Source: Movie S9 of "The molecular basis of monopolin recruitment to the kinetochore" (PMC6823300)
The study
The authors examine how the monopolin complex, known to act on sister kinetochores in meiosis I of budding yeast, associates with the kinetochore protein Dsn1. They mutate short conserved motifs in the Dsn1 N-terminus (Box 1, 2 and 3) and film living cells going through meiosis.

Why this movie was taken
It is the representative movie of the Box 1 mutant DSN1-L72D F74D in diploid Saccharomyces cerevisiae (SK1) in sporulation medium. CEN5-GFP (cyan) marks the centromere of only one of the two chromosome V homologs, so it follows one pair of sister chromatids. Mtw1-tdTomato (red) labels kinetochores and is used to follow progress through meiosis; the text says strains of this imaging type also carry Pds1-tdTomato, whose loss marks anaphase I onset. One panel, a maximum projection of 8 z-planes with contrast adjusted; letters A, B and C mark individual cells. The methods figure legend gives 15 min intervals; the printed clock runs from 0 to 4 h 45 min. The scale bar appears to read 3 µm.

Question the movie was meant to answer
In cells with this Dsn1 mutation, where do the CEN5-GFP-labelled sister chromatids go relative to the kinetochore masses at each meiotic division?

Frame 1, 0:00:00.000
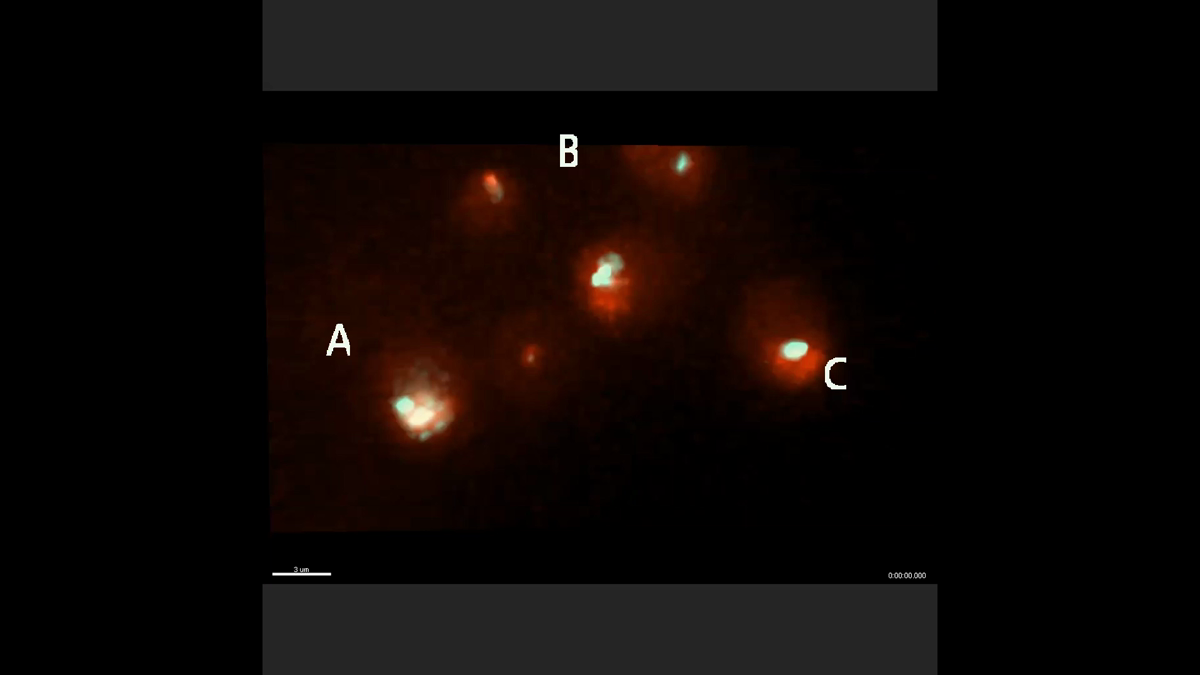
These diploid yeast cells are entering meiosis, in which one round of DNA replication is followed by two divisions. In meiosis I homologs normally separate while sister chromatids stay together, because monopolin, docked on the kinetochore protein Dsn1, makes the two sister kinetochores act as one unit attached to one pole. Cohesin protected near the centromere then holds the sisters together until meiosis II separates them. The L72D F74D change in Dsn1 Box 1 tests whether this motif is needed for that docking. Since CEN5-GFP marks only one homolog, both sisters should follow one kinetochore mass at anaphase I if monopolin works, whereas sisters that bi-orient too early could be pulled toward opposite poles or stretched between them.

The lettered cells all appear to be before anaphase I. In C, the sister centromeres lie together as a single CEN5-GFP focus on one nucleus-sized tdTomato region, and B has a similar arrangement with a larger, lobed GFP signal. That diffuse tdTomato is probably nuclear Pds1, meaning securin is still present and separase restrained. Cell A holds one distinct focus beside a bright mass where both signals overlap, with extra patches that may be autofluorescence, so its sister arrangement is less certain. No cell yet shows two separated kinetochore masses.

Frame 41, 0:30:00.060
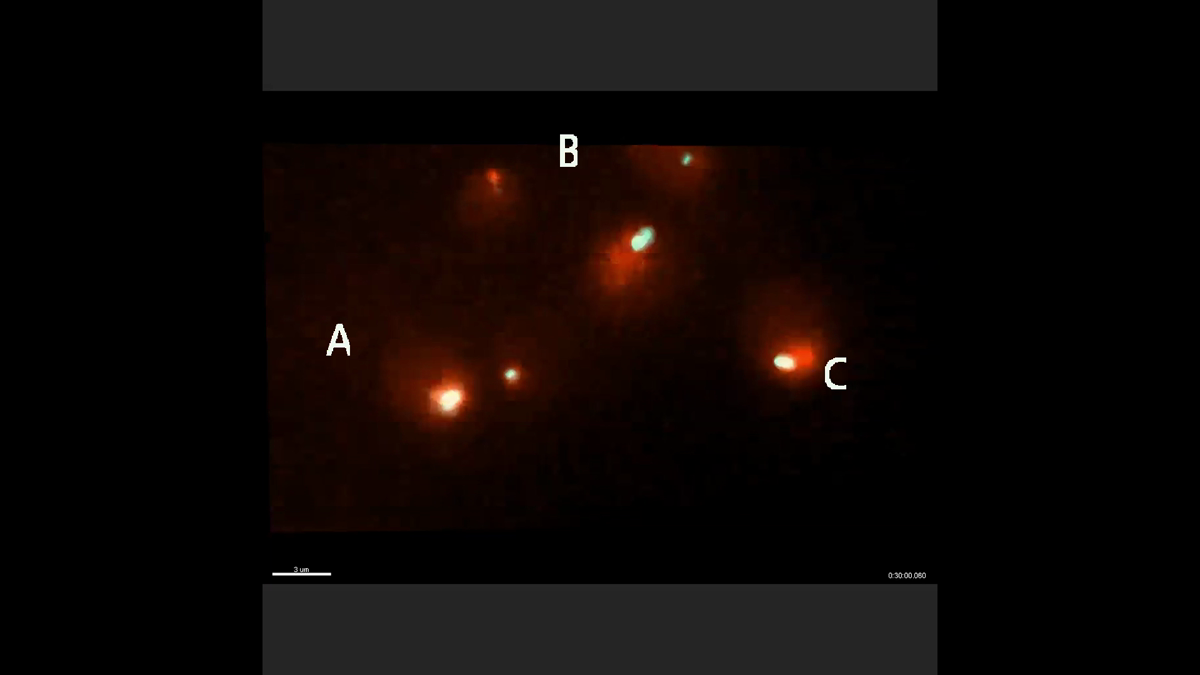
The lettered cells still seem to be before anaphase I, with the labelled sister centromeres held close together, presumably by cohesin. In B and C CEN5-GFP stays essentially one compact focus, slightly elongated in B, so any early bi-orientation has not visibly pulled the sisters apart. That focus changes sides of the tdTomato region between 15 min time points, crossing it in C and ending at its edge in B. This could be chromosome movement in prophase, nuclear rotation or early spindle attachment, and the sampling is too coarse to tell.

In A the scattered patches have gone, and one CEN5-GFP focus now coincides with a compact, bright tdTomato mass. The kinetochores have probably gathered near the spindle poles or on a short spindle, although overlap in projection could look similar. The small spot beside A was already present as a dim tdTomato focus, so it probably belongs to a neighbouring cell coming into focus, and is not evidence that A has divided.

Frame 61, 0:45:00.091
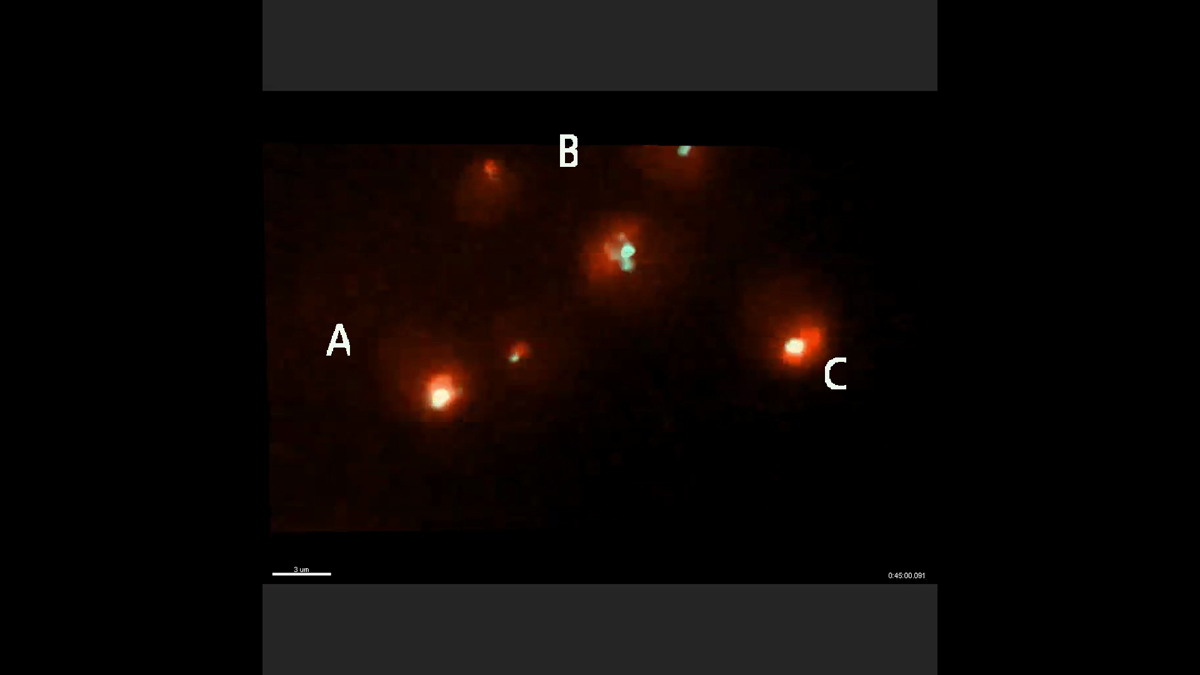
The lettered cells still hold their kinetochores in one nuclear region, with no second mass moving away, so anaphase I has not visibly begun. In B the centromere signal changes most: the compact CEN5-GFP focus breaks into a bright spot touching a dimmer lobe, with faint patches over the tdTomato. The sisters may have come slightly apart, as early bi-orientation could cause. However, B was also lobed at the start and compact in between, so a lasting split is not shown. Rapid chromosome movement, known from budding yeast prophase I, could produce the same pattern if the focus moved while the z-planes were being collected.

In C the sisters remain a single focus, now lying between tdTomato patches rather than at their edge. A also keeps one focus within its bright kinetochore mass. Persistent nuclear tdTomato is consistent with Pds1 still restraining separase, though Mtw1 shares that signal.

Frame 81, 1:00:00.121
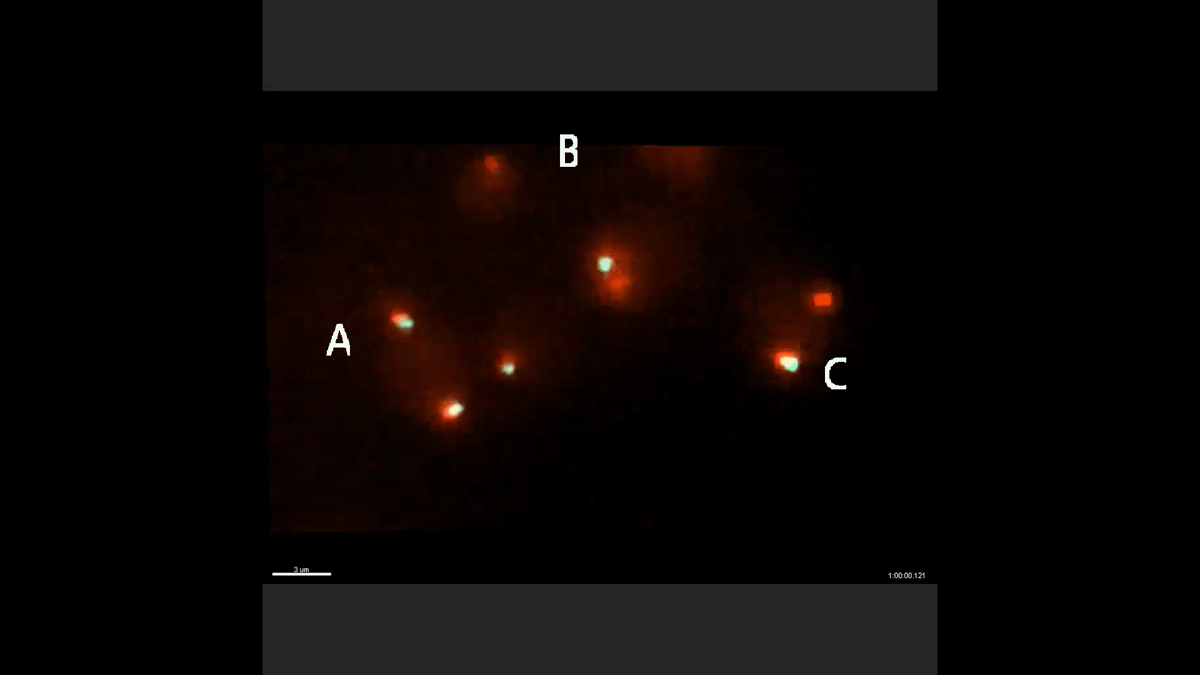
Cells A and C have now divided their kinetochores, but with opposite outcomes for the labelled sisters. In A, the single kinetochore mass has become two, about 5 µm apart, each carrying a CEN5-GFP focus. The sisters have gone to opposite poles, an equational split that fits sister kinetochores bi-orienting when Box 1 is mutated. Bi-orientation alone does not explain it: in yeast lacking the monopolin subunit Mam1, bi-oriented sisters usually stay within 2 µm because centromeric cohesin persists (PMC6426077). The cohesin linking A's centromeres must therefore also have been removed or failed, although Shugoshin-PP2A normally protects it through anaphase I. The 15 min gap hides whether the sisters were first stretched.

In C, the masses lie nearly 4 µm apart and CEN5-GFP stays with only one, so both sisters apparently moved to the same pole, the normal meiosis I pattern. The nuclear haze has thinned in both cells, consistent with Pds1 destruction freeing separase.

B keeps its haze and has a single compact focus again, so its earlier lobing was not a lasting separation.

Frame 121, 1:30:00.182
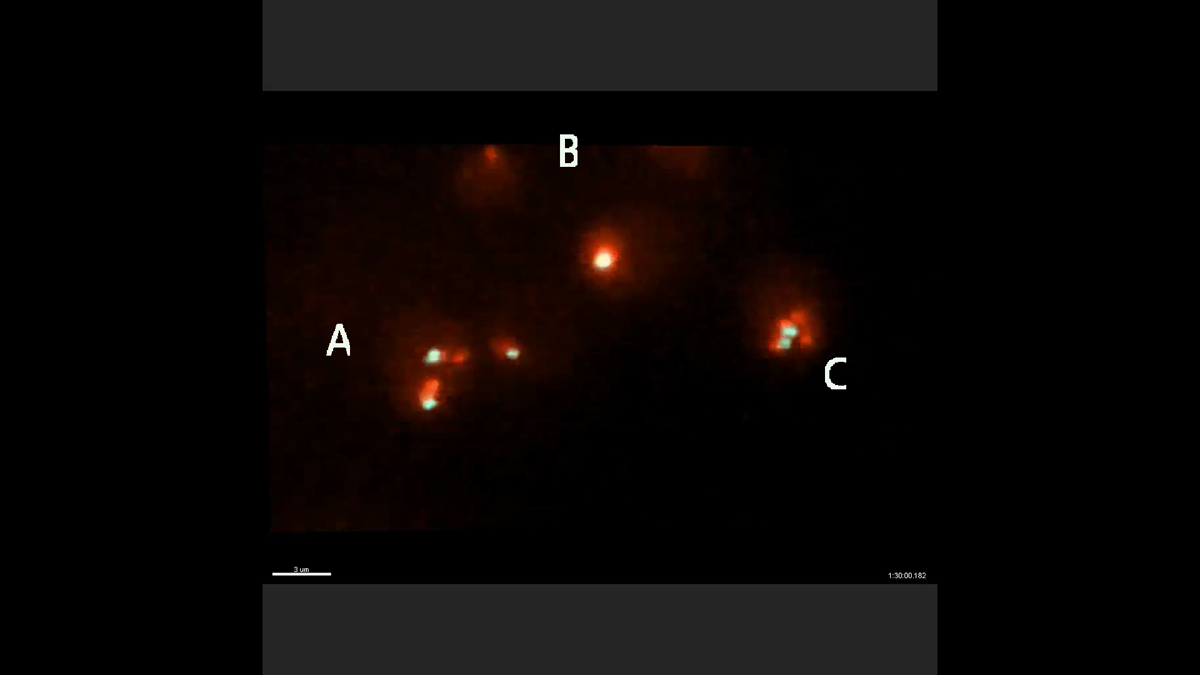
Cells A and C appear to be leaving anaphase I and building their two meiosis II spindles. In both, the kinetochore masses draw back together, from about 5 to 2 µm apart in A and already under 2 µm in C by 1:15, as expected when the long anaphase I spindle disassembles. Mtw1 then resolves into elongated or paired clusters.

In A, each mass still carries one CEN5-GFP focus, now at one end, which supports the earlier equational split. A chromatid without its sister cannot bi-orient, so each is probably attached to a single pole.

In C, the focus becomes two touching spots, still about 0.6 µm apart at 1:30 among roughly four Mtw1 clusters. These sisters probably bi-orient on one meiosis II spindle, pulled apart but still held by centromeric cohesin.

B gathers its kinetochores into one bright mass overlapping CEN5-GFP, as A did before dividing, so it is probably approaching or in metaphase I.

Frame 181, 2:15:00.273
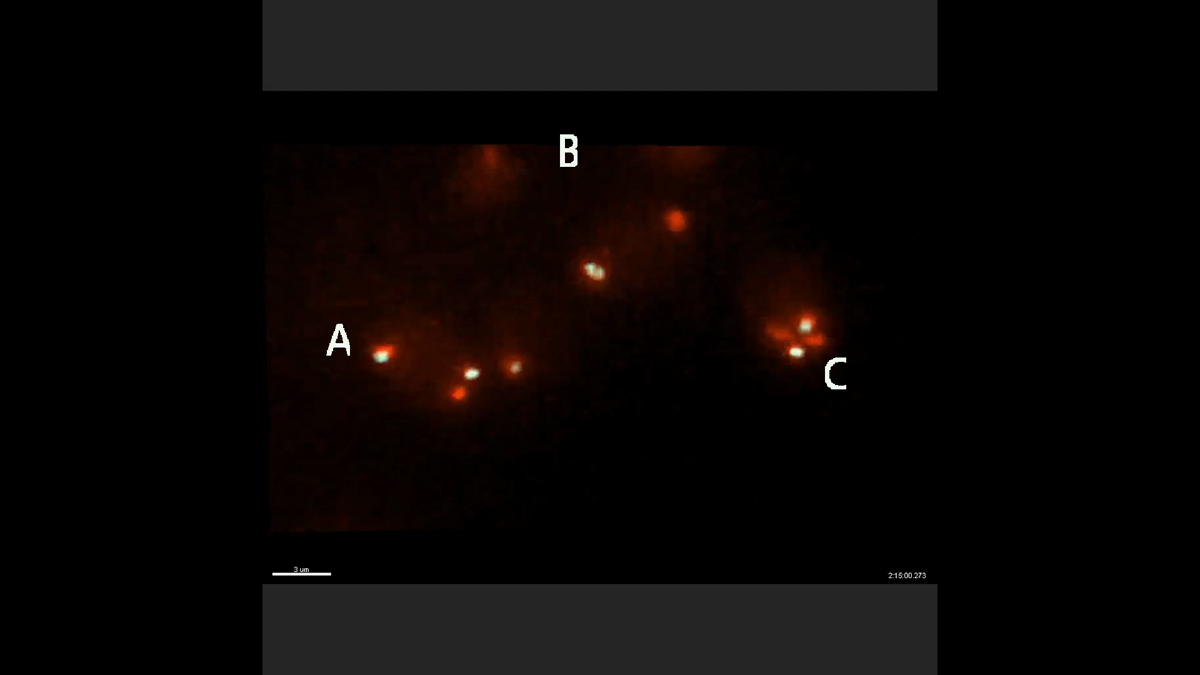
Cell B has gone through anaphase I and kept its sisters together. Its bright mass begins to stretch at 1:45 and is two masses about 5 µm apart by 2:00, while the nuclear haze fades, consistent with Pds1 loss. CEN5-GFP stays with only one mass, so both sisters went to one pole, as in C and unlike A. By 2:15 that focus is two touching spots, probably sister centromeres loosening or starting to bi-orient for meiosis II.

A appears to enter anaphase II. Its four Mtw1 clusters, two of them carrying GFP, form two roughly parallel pairs at 2:00, then lie as two groups about 4.5 µm apart at 2:15, as expected if both spindles elongate side by side. Each spindle would deliver its lone labelled chromatid to one end.

In C, the sisters reach two separate Mtw1 clusters about 1.4 µm apart by 1:45 and then hold at 1.4 to 1.6 µm through 2:15, while two GFP-free clusters lie across them. This steady gap suggests a metaphase II spindle pulling on sisters still joined by centromeric cohesin, since cohered, bi-oriented sisters in related strains stay within 2 µm (PMC6426077). A slow start to anaphase II remains possible.

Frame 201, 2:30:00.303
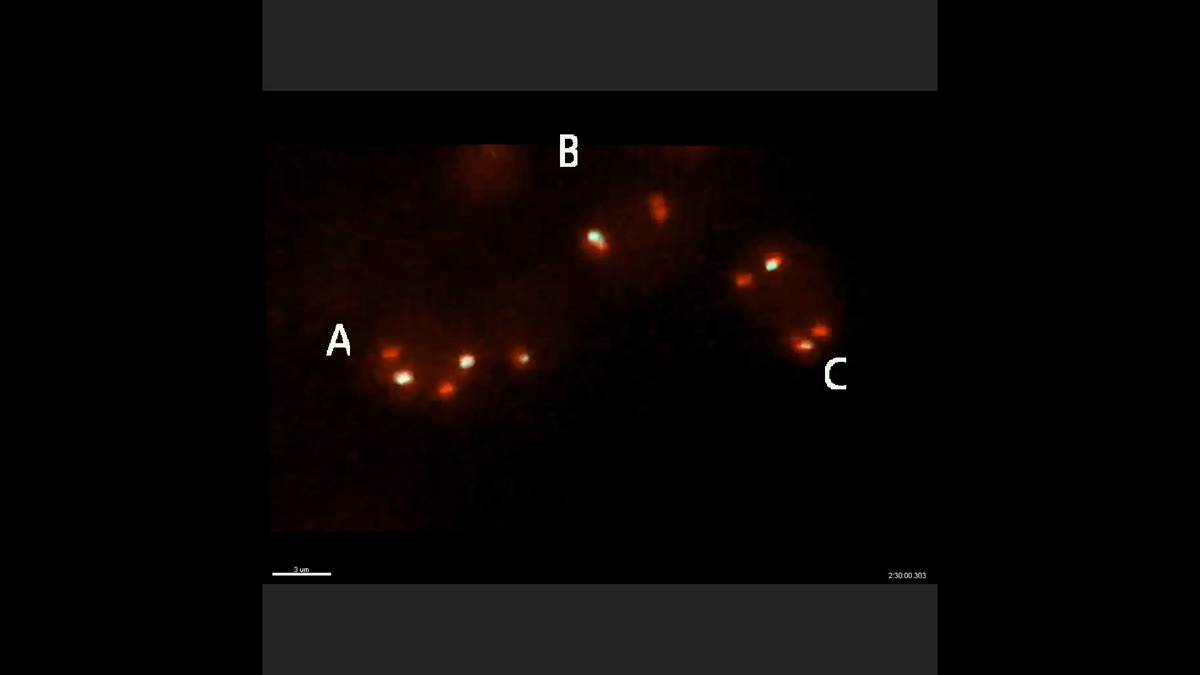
Cell C carries out anaphase II, and its labelled sisters finally part. Its four Mtw1 clusters now form two pairs, and the two CEN5-GFP foci move from about 1.4 to over 4 µm apart, one in each pair. Separation this large goes beyond metaphase stretching, so separase has presumably cut the remaining centromeric cohesin. C thus completes the normal order: sisters together in meiosis I, apart in meiosis II.

A has four distinct Mtw1 clusters, two carrying GFP, and the groups draw back from about 4.5 to about 3 µm. Its meiosis II spindles have probably begun to disassemble, leaving four chromosome sets, two with a labelled chromatid.

B is leaving anaphase I: its masses close from about 5 to 3.6 µm and elongate, probably as meiosis II spindles form. Its sisters return to one bright, tailed GFP focus within one mass, so the paired spots at 2:15 were not a lasting separation.

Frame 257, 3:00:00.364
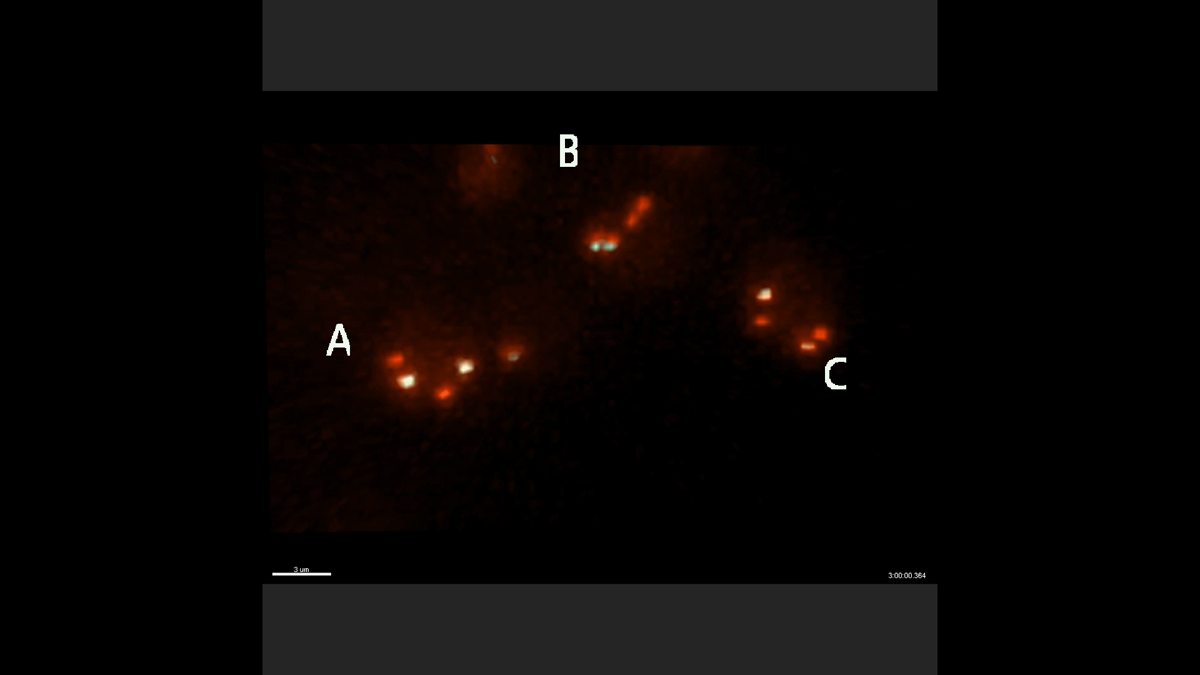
Cell B has assembled its two meiosis II spindles, and its labelled sisters now appear to be bi-oriented on one of them. Its masses draw in from about 3.6 to 2.4 µm, and by 3:00 each has resolved into two Mtw1 clusters, about 1 µm apart. CEN5-GFP becomes two touching spots at 2:45 and then two spots about 0.8 µm apart, one beside each cluster of the same pair. Unlike the transient doublet at 2:15, this splitting persists and matches the Mtw1 pairing. The sisters are probably under tension in metaphase II, with protected centromeric cohesin still resisting, as in C at 1:30.

C appears to be leaving anaphase II. Its two CEN5-GFP foci ease back from over 4 to about 3.5 µm but remain in different clusters, so sister separation is complete and the spindles are probably disassembling.

A keeps its four clusters, two with GFP, almost unchanged, consistent with finished divisions.

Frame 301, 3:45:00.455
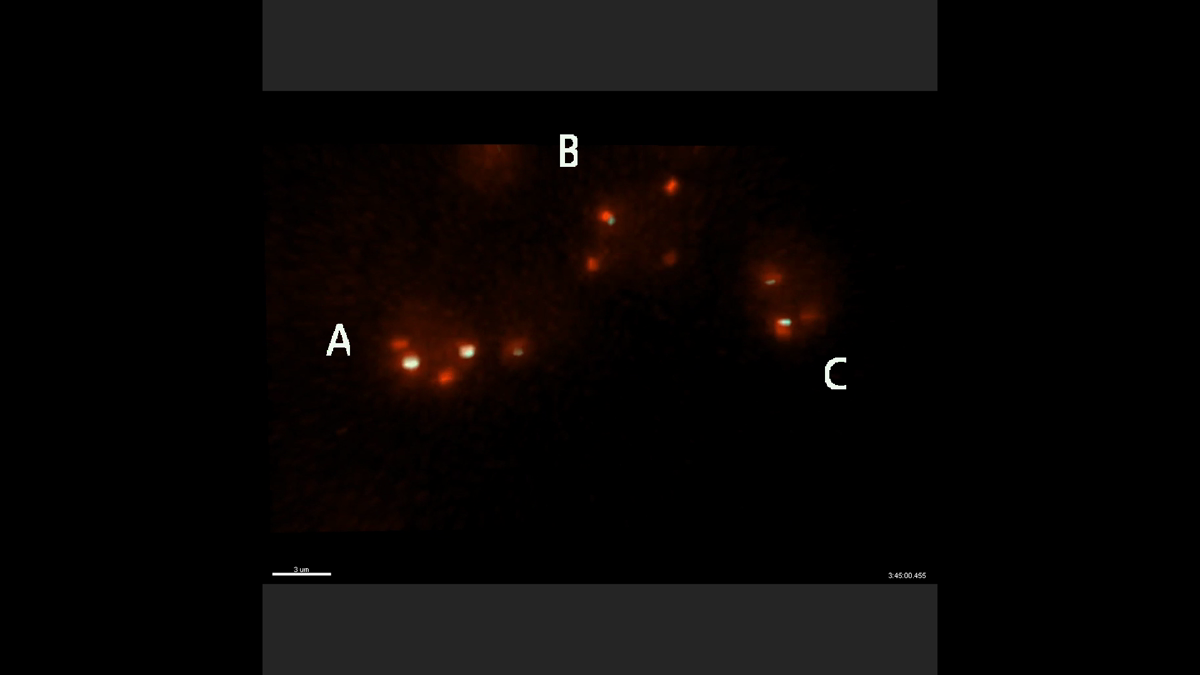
Cell B appears to carry out anaphase II and give four kinetochore clusters. By 3:15 its labelled sisters, about 0.8 µm apart at 3:00, occupy different Mtw1 clusters roughly 2.2 µm apart, so separase has probably cut the remaining centromeric cohesin. Four clusters are distinct at 3:30 and spread to about 2.5 to 4 µm between neighbours by 3:45, as elongating spindles would do. However, only one cluster carries visible CEN5-GFP at both 3:30 and 3:45. The other sister, already much the dimmer focus at 3:15, has probably faded or left the imaged planes; both sisters ending in one nucleus cannot be strictly excluded, but would require them to rejoin.

In C, the two foci end about 2.2 µm apart, down from about 3.5 µm at 3:00 to 3:15, while Mtw1 weakens and one cluster is no longer resolved. The separate nuclei are probably repositioning or rotating after division, as the sisters keep to different clusters. A holds its four clusters, two with GFP, consistent with completed meiosis.

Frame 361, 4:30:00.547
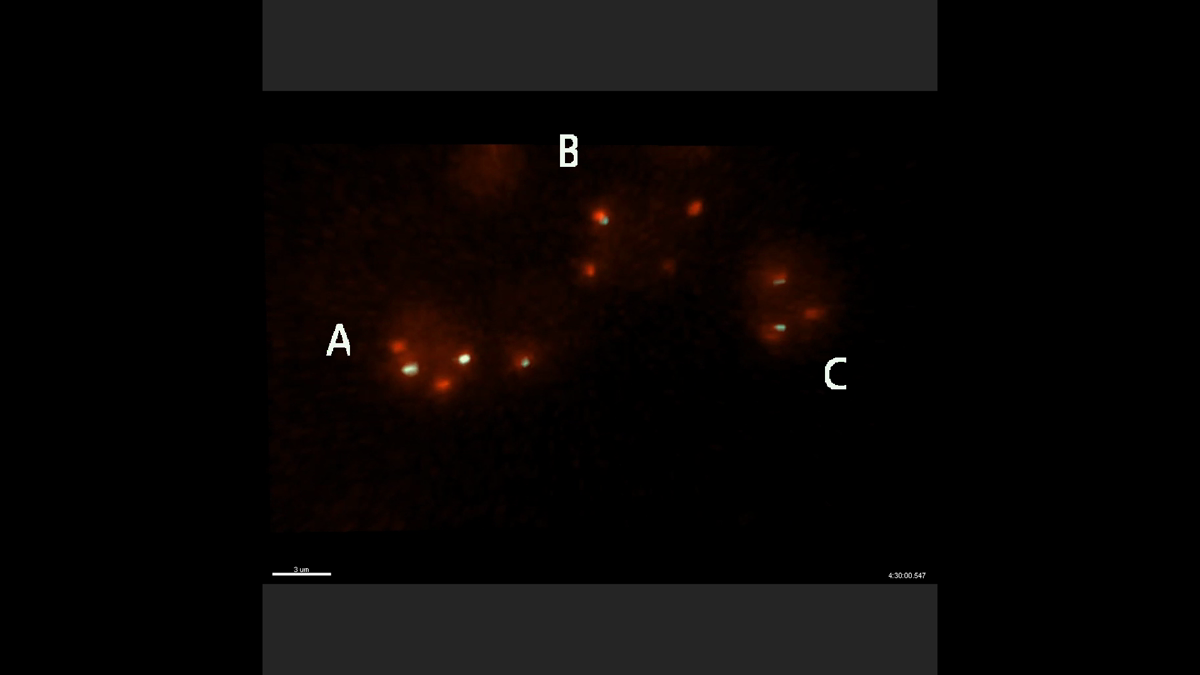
All three cells now appear to have finished both divisions, and their chromosome sets mostly hold position, as expected once the meiosis II spindles are gone. In A, four Mtw1 clusters persist, with the two CEN5-GFP sisters still about 3 µm apart in different ones. In C, the sisters drift apart from about 2.2 to 2.9 µm by 4:15 and ease back to 2.3 µm by 4:30, always beside different clusters, and a third, GFP-free cluster becomes clearer by 4:30. A small shift that reverses suggests nuclei turning or settling rather than another division.

B shows the clearest movement: one GFP-free cluster moves outward by 4:00, widening its distance from the GFP-bearing cluster from about 3.7 to nearly 5 µm, then stays there. This is probably nuclear repositioning, perhaps during spore packaging, although late spindle elongation is possible. B's second sister never reappears, so it was not missed at just one time point. The remaining focus brightens and dims while another Mtw1 cluster fades, so depth or weak signal could hide the missing sister, but its final nucleus remains unknown.

